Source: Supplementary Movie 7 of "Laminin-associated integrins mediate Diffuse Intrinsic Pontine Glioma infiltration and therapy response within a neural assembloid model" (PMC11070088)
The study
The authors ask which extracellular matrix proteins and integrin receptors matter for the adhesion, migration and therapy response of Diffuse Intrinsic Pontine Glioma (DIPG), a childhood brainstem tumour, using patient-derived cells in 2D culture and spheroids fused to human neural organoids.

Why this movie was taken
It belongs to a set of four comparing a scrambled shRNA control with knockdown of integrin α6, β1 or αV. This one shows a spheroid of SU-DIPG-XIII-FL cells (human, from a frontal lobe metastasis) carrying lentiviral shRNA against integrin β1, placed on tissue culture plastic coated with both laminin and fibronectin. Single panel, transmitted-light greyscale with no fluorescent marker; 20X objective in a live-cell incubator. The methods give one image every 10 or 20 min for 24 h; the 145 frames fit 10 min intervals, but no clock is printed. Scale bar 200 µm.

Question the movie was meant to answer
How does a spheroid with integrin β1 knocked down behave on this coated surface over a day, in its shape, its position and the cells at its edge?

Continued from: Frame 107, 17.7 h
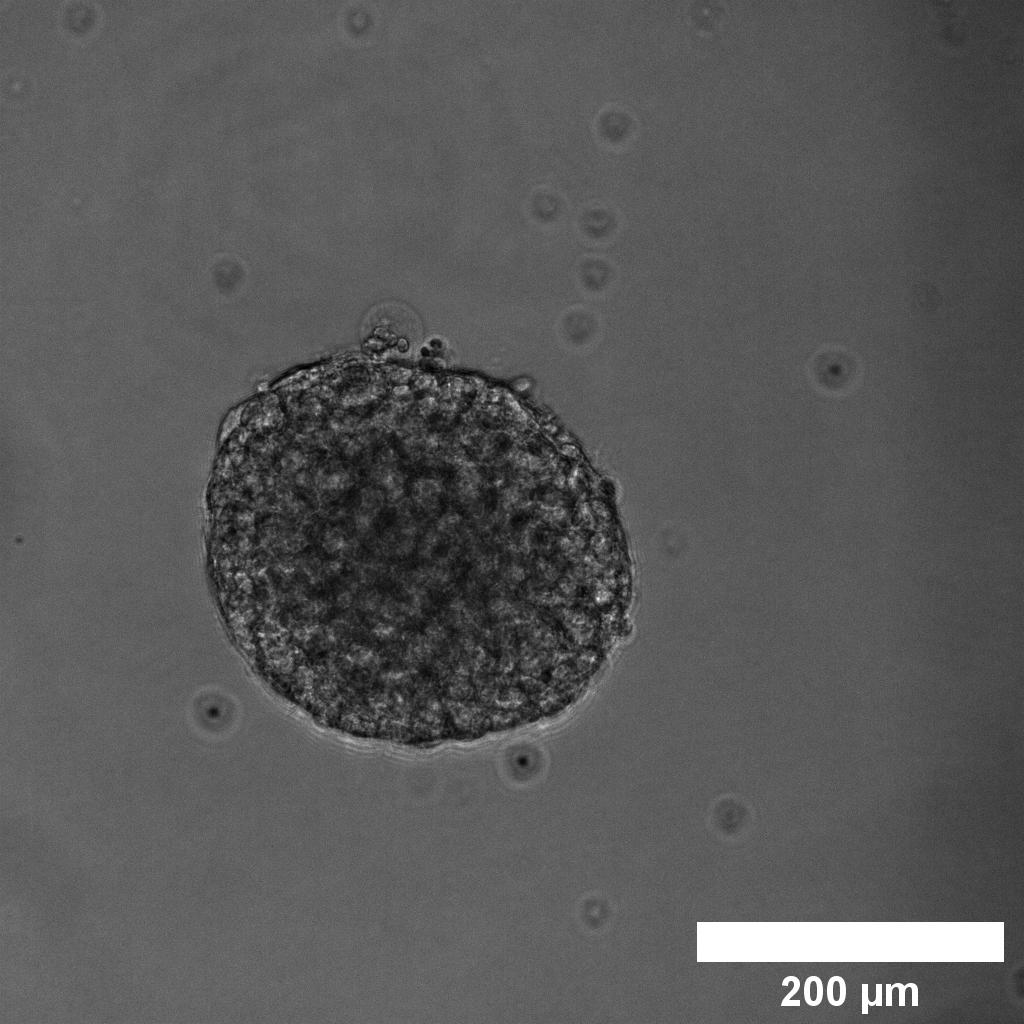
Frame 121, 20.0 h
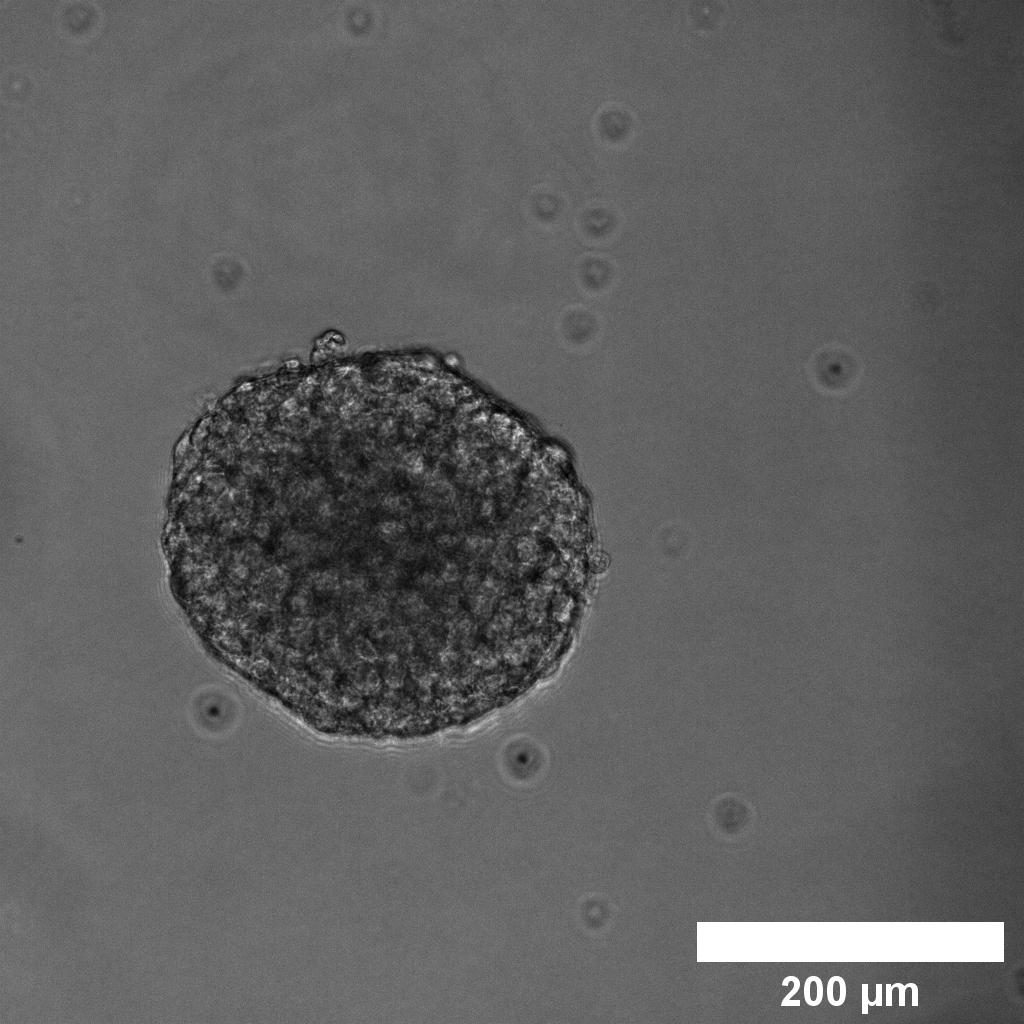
The balloon on the β1-knockdown spheroid collapses, while the mass lurches and then pivots without spreading. The outline, still distinct at 18.2 h around its small bodies, grows faint by 18.5 h and is gone by 18.7 h. Fine granules linger in the space it enclosed, and the small bodies crumple into a hooked cluster. This looks like rupture, as expected of a dying cell's swollen membrane; in other cells, apoptosis left uncleared can end in membrane ballooning and lysis [PMC5216131]. The neighbouring dark-centred bodies sink into the rim over the same period.

The centre moves about 24 µm in 2.3 h, fastest at 18.3-18.7 h, when 17 µm of sliding comes with a sharp clockwise turn of about 7°. The slide then slows while the mass turns back anticlockwise by some 19° by 20.0 h. All sides of the rim and the core share the turn, so the spheroid pivots flat; the body on the lower flank overshoots slightly and the clump lags. Balloon loss and lurch coincide, but nothing shows that one caused the other. A weak hold that allows pivoting fits, though hidden traction remains possible.

After 20 h the footprint has not grown, and no rim cell flattens onto laminin or fibronectin.

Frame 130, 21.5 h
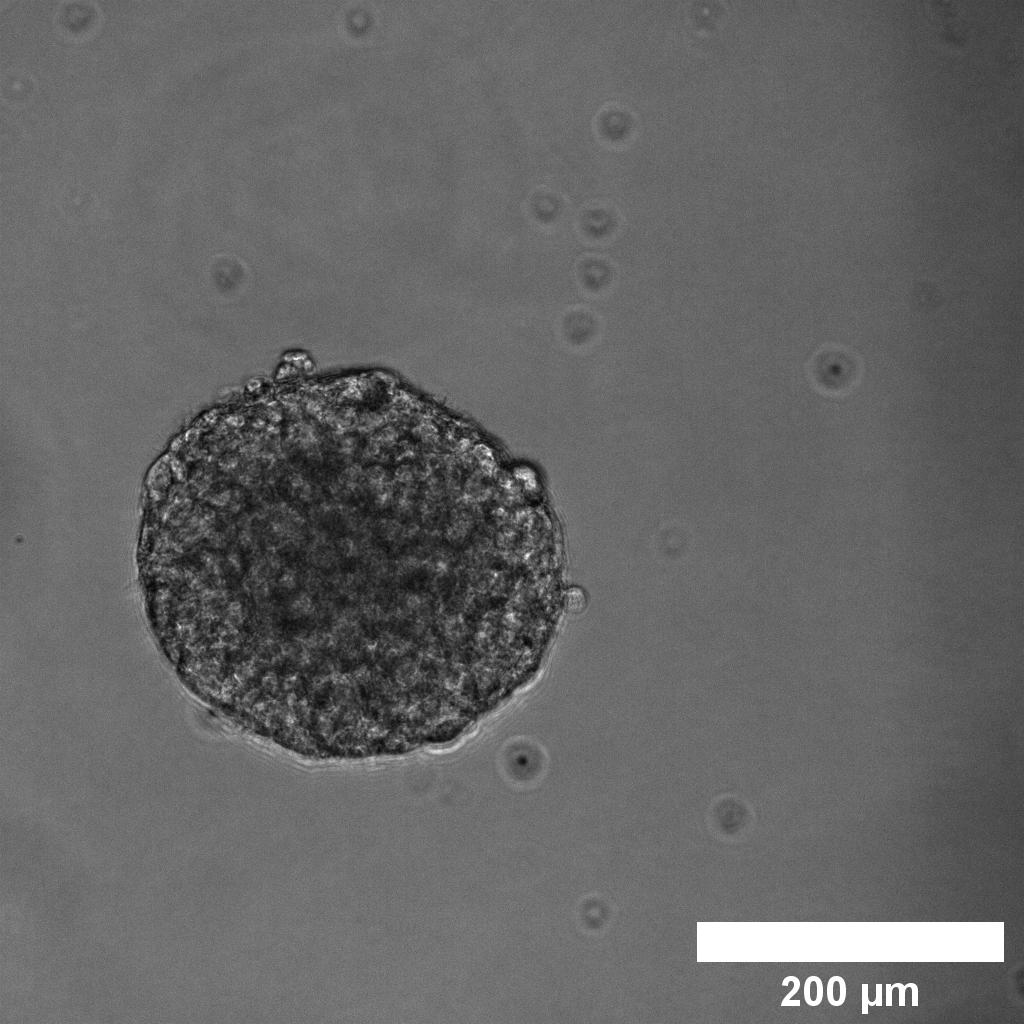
The β1-knockdown spheroid first rocks in place, turning 2-3° back and forth until about 20.7 h with no net travel, then slides as one body, so its stop-start drift continues without spreading. Most of its roughly 25 µm shift falls between 20.7 and 21.3 h. The net turn is only about 1°, and rim and core stay in step; the body on the lower flank swings about 4°. A weak hold that slips in bursts fits, as does intermittent hidden traction.

The mass slides partly over a dark-centred loose body without visibly pushing it. That body probably lies beneath an overhanging rim, as expected if the spheroid stays rounded above a small contact zone rather than flattening against laminin or fibronectin.

A rim cell or bleb on the upper flank swells into clear profile from about 20.3 h, while the small bright body nearby fades. Rounding or blebbing could explain this; it does not flatten onto the matrix. The footprint stays constant and no migrating cell leaves the edge.

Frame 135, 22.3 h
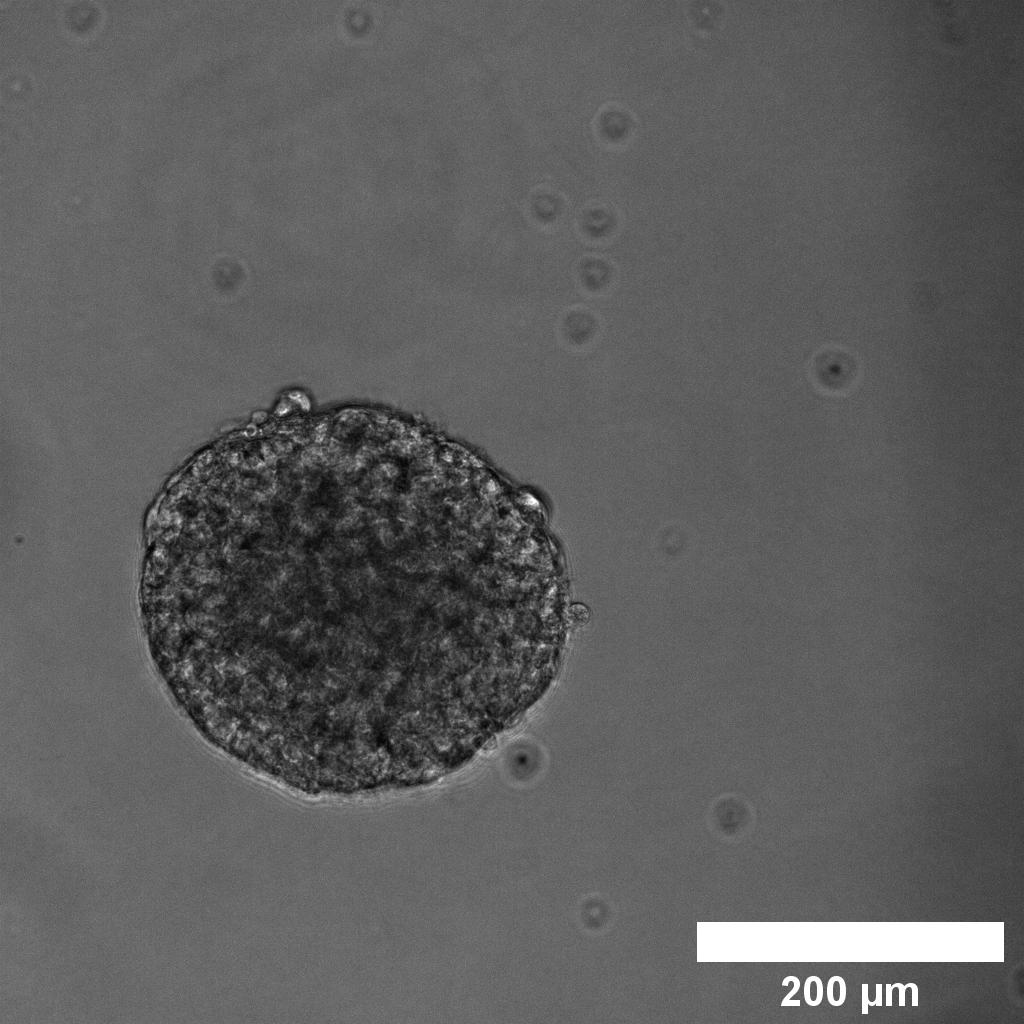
The β1-knockdown spheroid slides again as one cohesive body, now gathering speed and on a new heading. Its centre moves about 22 µm in 50 minutes, roughly 8 µm of it in the first half hour and the rest after 22.0 h, while neighbouring loose bodies hold still. The whole mass turns about 3° anticlockwise, rim and core together; the body on the lower flank swings a little more and the clump remnant a little less. Intermittent slipping over a weak hold still fits, though hidden traction is not excluded.

The leading rim covers faint bodies lying in its path and reaches the edge of a dark-centred one without displacing it, which again suggests a rounded underside.

The outline becomes smoother as angles on the upper and lower rim soften, and the upper-flank bleb sinks partly from profile. Cortical tension could round the surface. After 22 h the footprint is unchanged, and no rim cell flattens or leaves on laminin or fibronectin.

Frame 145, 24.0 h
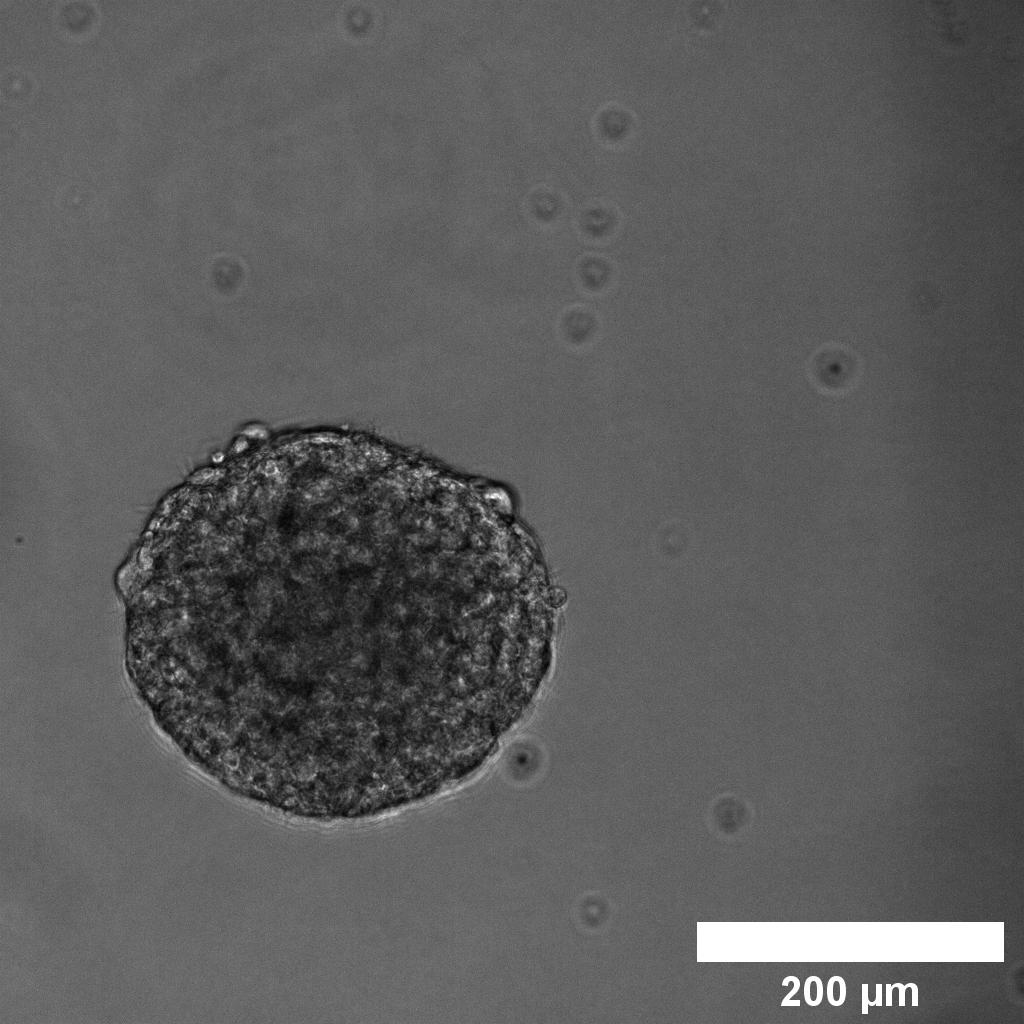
The β1-knockdown spheroid ends the day cohesive, thick and unspread, and it is slightly smaller in outline than at the start. Its long axis has shortened from about 325 to 290 µm while the short axis stays near 260 µm, so it is rounder and its footprint is some 11% smaller. Cohesion and cortical tension probably compacted it, though its height is not visible. It slides another 18 µm or so, mainly by 23.5 h, then nearly stops, stepping back by about 3 µm, while loose bodies stay fixed. The whole mass turns about 10° anticlockwise, mostly by 23.2 h, so in-plane rotation this time accompanies the slide.

From about 22.8 h a clear cell or bleb on the leading flank emerges into profile, having turned with its neighbours; it may be rounding or blebbing. Fine bristles show along the nearby rim, possibly filopodia, but none becomes a flattened protrusion.

After 24 h no cell has visibly migrated onto laminin or fibronectin. In the companion scrambled-control movie, a spheroid on the same double coat sends out processes and spreads to more than three times its first outline, so the coating can support spreading. Any remaining β1 or αV binding here was apparently too weak to overcome cohesion. Neither the degree of knockdown nor viability is shown.

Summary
Spheroid spreading is a contest between cell-cell cohesion and traction on matrix. Integrins supply the grip, and β1 is shared by the main laminin receptors and α5β1 [PMC7037280], so its knockdown should weaken attachment to both coats, leaving αV pairs and residual β1. Cohesion prevailed here throughout the 24 h. The mass started about 325 by 260 µm with a shallow notch and rounded up slowly, mostly by 20 h, to about 290 by 260 µm, so its footprint shrank by some 11% and never broadened. It was not immobile: its centre ended roughly 155 µm from its start. It drifted about 75 µm by 9.2 h and another 35 µm by 12.0 h, stepped back overall by about 25 µm by 17.7 h, then moved about 70 µm by the end. It also turned flat, with rim and core in step: about 14° clockwise by 5.3 h, some 27° anticlockwise by 10.3 h, rocking back and forth until 18 h, a sharp 7° clockwise at 18.3-18.7 h and roughly 30° anticlockwise after that. Small rim bodies moved differently from the mass, so they were probably loosely tethered. A balloon-like bleb, probably on a dying cell, persisted from about 0.5 h and collapsed between 18.3 and 18.7 h. Weak anchorage explains this best, although hidden traction remains possible.

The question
For visible behaviour, the movie answers clearly. The β1-knockdown spheroid stayed compact and thick, became slightly smaller in outline and rounder, and moved as one body. Its edge cells stayed rounded or flush with the rim, with blebs, small bodies and fine bristles, but none flattened or visibly migrated onto the matrix. The 0.0, 12.0 and 24.0 h frames show the unspread, slowly rounding footprint, and the 9.2, 12.0, 17.7 and 24.0 h frames show the displacement and partial reversal against fixed loose bodies. The companion movies support a role for β1: on the same coat the scrambled control spreads to over three times its first outline, the αV-knockdown spheroid pulls outward for about nine hours before rounding up, and the α6-knockdown spheroid stays compact and wanders much like this one. Each is a single spheroid, the control is smaller and already has processes in its first frame, and neither knockdown nor viability is shown here, so the mechanism is only partly answered.

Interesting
First, the spheroid slides, pivots and reverses its turning as a rigid body. This could mean passive nudging over a small, compliant contact, or weak traction by hidden cells; hours of turning in one sense followed by reversal are compatible with both. Motion is certain; its cause is not. Imaging actin and paxillin at the underside, tracking beads for flow, and inhibiting myosin would distinguish them.

Second, a rim balloon enclosing several small bodies persists about 18 h, then disappears within some 20-30 minutes, leaving fine granules and a crumpled cluster. Rupture of a dying cell, as in secondary necrosis [PMC5216131], is plausible with moderate to good confidence; loss of β1 anchorage as its cause is a guess. Annexin V, a caspase-3/7 reporter and a membrane-impermeant dye, compared with scrambled spheroids, would test it.

Third, the mass rounds and rim bristles appear without spreading, while the fine cell texture keeps changing over hours. Cohesion and cortical tension may compact a mass whose cells still jostle and make filopodia. Confidence is moderate for rounding, since no rolling accompanies it, and low for the bristles, which could be debris. Three-dimensional imaging with labelled actin, plus cadherin or myosin inhibition, would test this; blocking αV would show whether residual fibronectin binding matters.

